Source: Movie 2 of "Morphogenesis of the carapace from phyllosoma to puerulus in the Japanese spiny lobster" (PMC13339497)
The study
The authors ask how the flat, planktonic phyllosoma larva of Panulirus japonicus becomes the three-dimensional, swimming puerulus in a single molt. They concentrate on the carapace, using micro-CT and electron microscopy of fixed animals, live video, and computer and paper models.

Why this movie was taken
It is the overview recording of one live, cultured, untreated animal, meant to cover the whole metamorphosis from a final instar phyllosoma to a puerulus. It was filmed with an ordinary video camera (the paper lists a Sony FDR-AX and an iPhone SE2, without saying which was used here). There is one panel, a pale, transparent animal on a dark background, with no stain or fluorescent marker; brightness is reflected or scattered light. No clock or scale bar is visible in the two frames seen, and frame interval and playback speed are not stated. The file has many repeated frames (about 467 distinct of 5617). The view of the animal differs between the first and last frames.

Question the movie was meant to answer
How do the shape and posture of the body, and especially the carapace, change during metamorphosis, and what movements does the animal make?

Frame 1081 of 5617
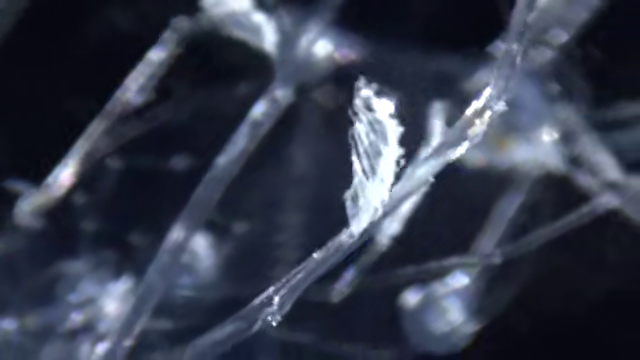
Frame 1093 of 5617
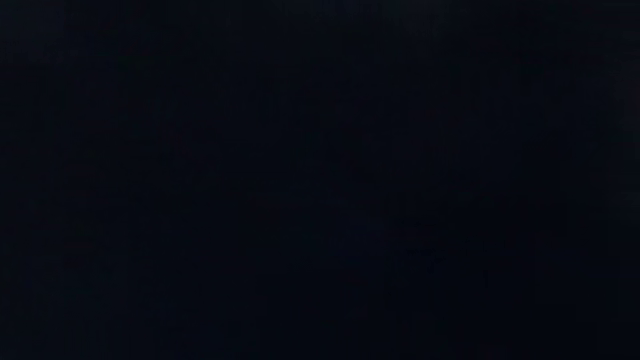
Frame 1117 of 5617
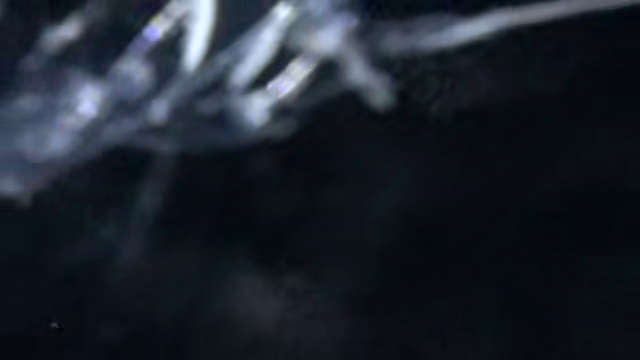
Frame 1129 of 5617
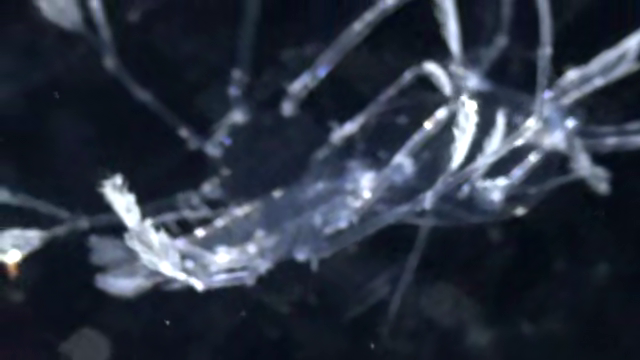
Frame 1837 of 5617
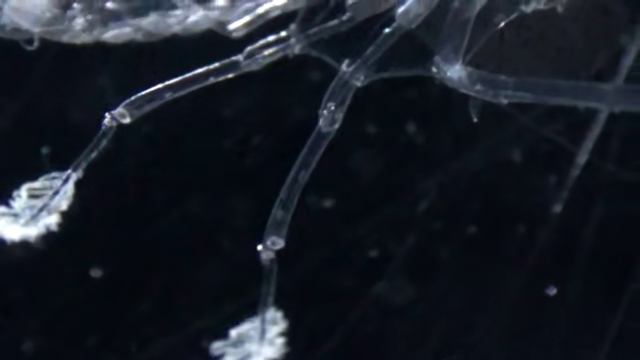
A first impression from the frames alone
The still-broad shield may already be finely corrugated. Seen: a set of fine, evenly spaced concentric arcs lies in the clear shield next to the eye. A slender limb crossing that patch looks saw-toothed, at about the spacing of the arcs, while limbs outside the patch have smooth edges. Inference: a thin sheet with regular shallow pleats would refract a straight limb into a zigzag, so the shield epidermis or cuticle may be wrinkling before the overt retraction seen from about 2451. Earlier notes call the shield smooth at this stage. A sheet that contracts beneath a fixed cuticle should buckle into parallel folds, and their direction would report the main axis of contraction. Alternatives: long setae on the limb itself (a bristled maxilliped end lies nearby), vibration combined with video line artefacts, or ripples in the water surface.

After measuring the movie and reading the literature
Fine ripples in a lobster larva's clear shield
In one filmed spiny lobster larva that was starting to change shape, the glass-clear shield showed fine, evenly spaced curved ripples, and a straight line behind it, probably a scratch on the dish, looked saw-toothed there.

What is missing comes first: one live animal, no second movie that can be tested, no longitudinal section, and no clean proof that the arcs travel with the shield. Within those limits the first reader's picture is real, though the object is different.

A phyllosoma is a leaf-like, glass-clear larva that turns into a shrimp-shaped puerulus in one moult. The 'limb' that looked saw-toothed at frame 1450 is most likely a scratch on the dish, because it runs on straight beyond the animal. Under the shield it breaks into oblique teeth. The gradient-energy score is 0.43-0.91 in 7 of 7 frames from 1411 to 1501, and 0.08-0.22 nearer the margin in 6 of 6. In the earlier stretch 921-1011 it is 0.74-1.12 in 4 of 4 frames, against 0.06-0.11 outside the animal in 3 of 3. Arcs beside the line in frame 1451 repeat every 8.5-10.9 px. A straight line bent only under a striped, clear sheet is what shallow ripples would do.

Some measurements go against a stronger claim. Two of three arc patches moved with the body between 1451 and 1461, but the 9 px difference from the line equals one arc period, so the match could be displaced by one ripple. Three of four control patches had sizeable spectral peaks. A second faint scratch under the margin looks nearly straight.

Timing is uncertain. The ripples are there by 921, with the eyes still outside, so 1450 is not their start. Five of five upper or lateral segments in 541-741 are smooth (0.06-0.09), where shrunken later frames still give 0.20-1.03. But two of two lower segments score 0.18 and 0.29, and limbs, tilt and region differ. Onset during the movie is therefore only suggested.

In the source paper, Fig. 2 and its text report epithelial detachment and contraction, without ripples, and one coarse furrow in an animal that died. Yet Fig. 1a shows similar concentric arcs over a full-width shield with extended eyes. This means that contraction need not have begun, and permanent architecture remains almost as likely (about 0.4) as pleats of epidermis or new cuticle (about 0.45). The cause is untested. What is left as new is the live, refracting fine relief in this one animal.

Deciding tests: longitudinal sections of intermoult, late premoult and early metamorphic shields, since the transverse cut in Fig. S1 could miss the arcs; and filming one shield at fixed tilt over a line grid from before onset.

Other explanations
(1) Permanent striation (sculpture of the old cuticle, haemolymph channels between rows of pillars, or digestive gland tubules), seen only at some tilts: about 0.4. For: Fig. 1a; refraction grows with tilt and with distance from the dish, which was not controlled; lower segments at 731-741 are not clearly smooth. Against: 5 of 5 upper or lateral early segments are smooth, but in a different part or tilt of the shield. (2) New cuticle pleated before the moult: within the 0.45, not separable. (3) Setae on a limb: about 0.04. Against: straight, bare continuation outside the animal; arcs lie on both sides of the line. (4) Water ripples: about 0.04. Against: two stretches, arcs confined to the shield in the pictures; the body-fixedness test is inconclusive. (5) Video sharpening, interlace or compression: about 0.03. Against: curved arcs not aligned to rows; absent on the same scratch outside. (6) Beading of the scratch itself: about 0.01; outside score 0.06-0.11 at 921-1001.

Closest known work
Nearest opened: PMC13339497 (source). Same: tissue, stage, and the idea that anisotropic contraction under a constraining cuticle buckles the carapace. Differs: one coarse dorsal furrow in a dead animal. What is left as new: fine periodic relief seen live through its refraction in one animal; the similar arcs of Fig. 1a are visible in print but undiscussed in what I read. PMC4550925 (opened, passages): digestive glands retract from the shield edges before the moult in Sagmariasus verreauxi; no shield pleats in the passages read. PMC7806817 and PMC7596553 (abstracts in search only): beetle horn primordia folded under the larval cuticle; same kind of folding, different animal. No description of phyllosoma shield ripples surfaced in six searches; older taxonomic and histological papers are mostly outside this collection.

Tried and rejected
Ridge-centroid period fit: peaks appeared outside the shield too (periods 10.9-14.1 px, residuals up to 1.56 px), so rejected. Arc spectrum: supportive only, since three of four control patches had sizeable peaks. Patch tracking: inconclusive because of the one-period ambiguity. Late scratches at 2601-3041 as a test of old cuticle alone: smooth, but mostly outside the shield outline. Frames 1301-1341: outside controls noisier than inside. Absolute spacing: no scale in the movie; about 0.2 mm in Fig. 1a is an estimate by eye from its scale bar.

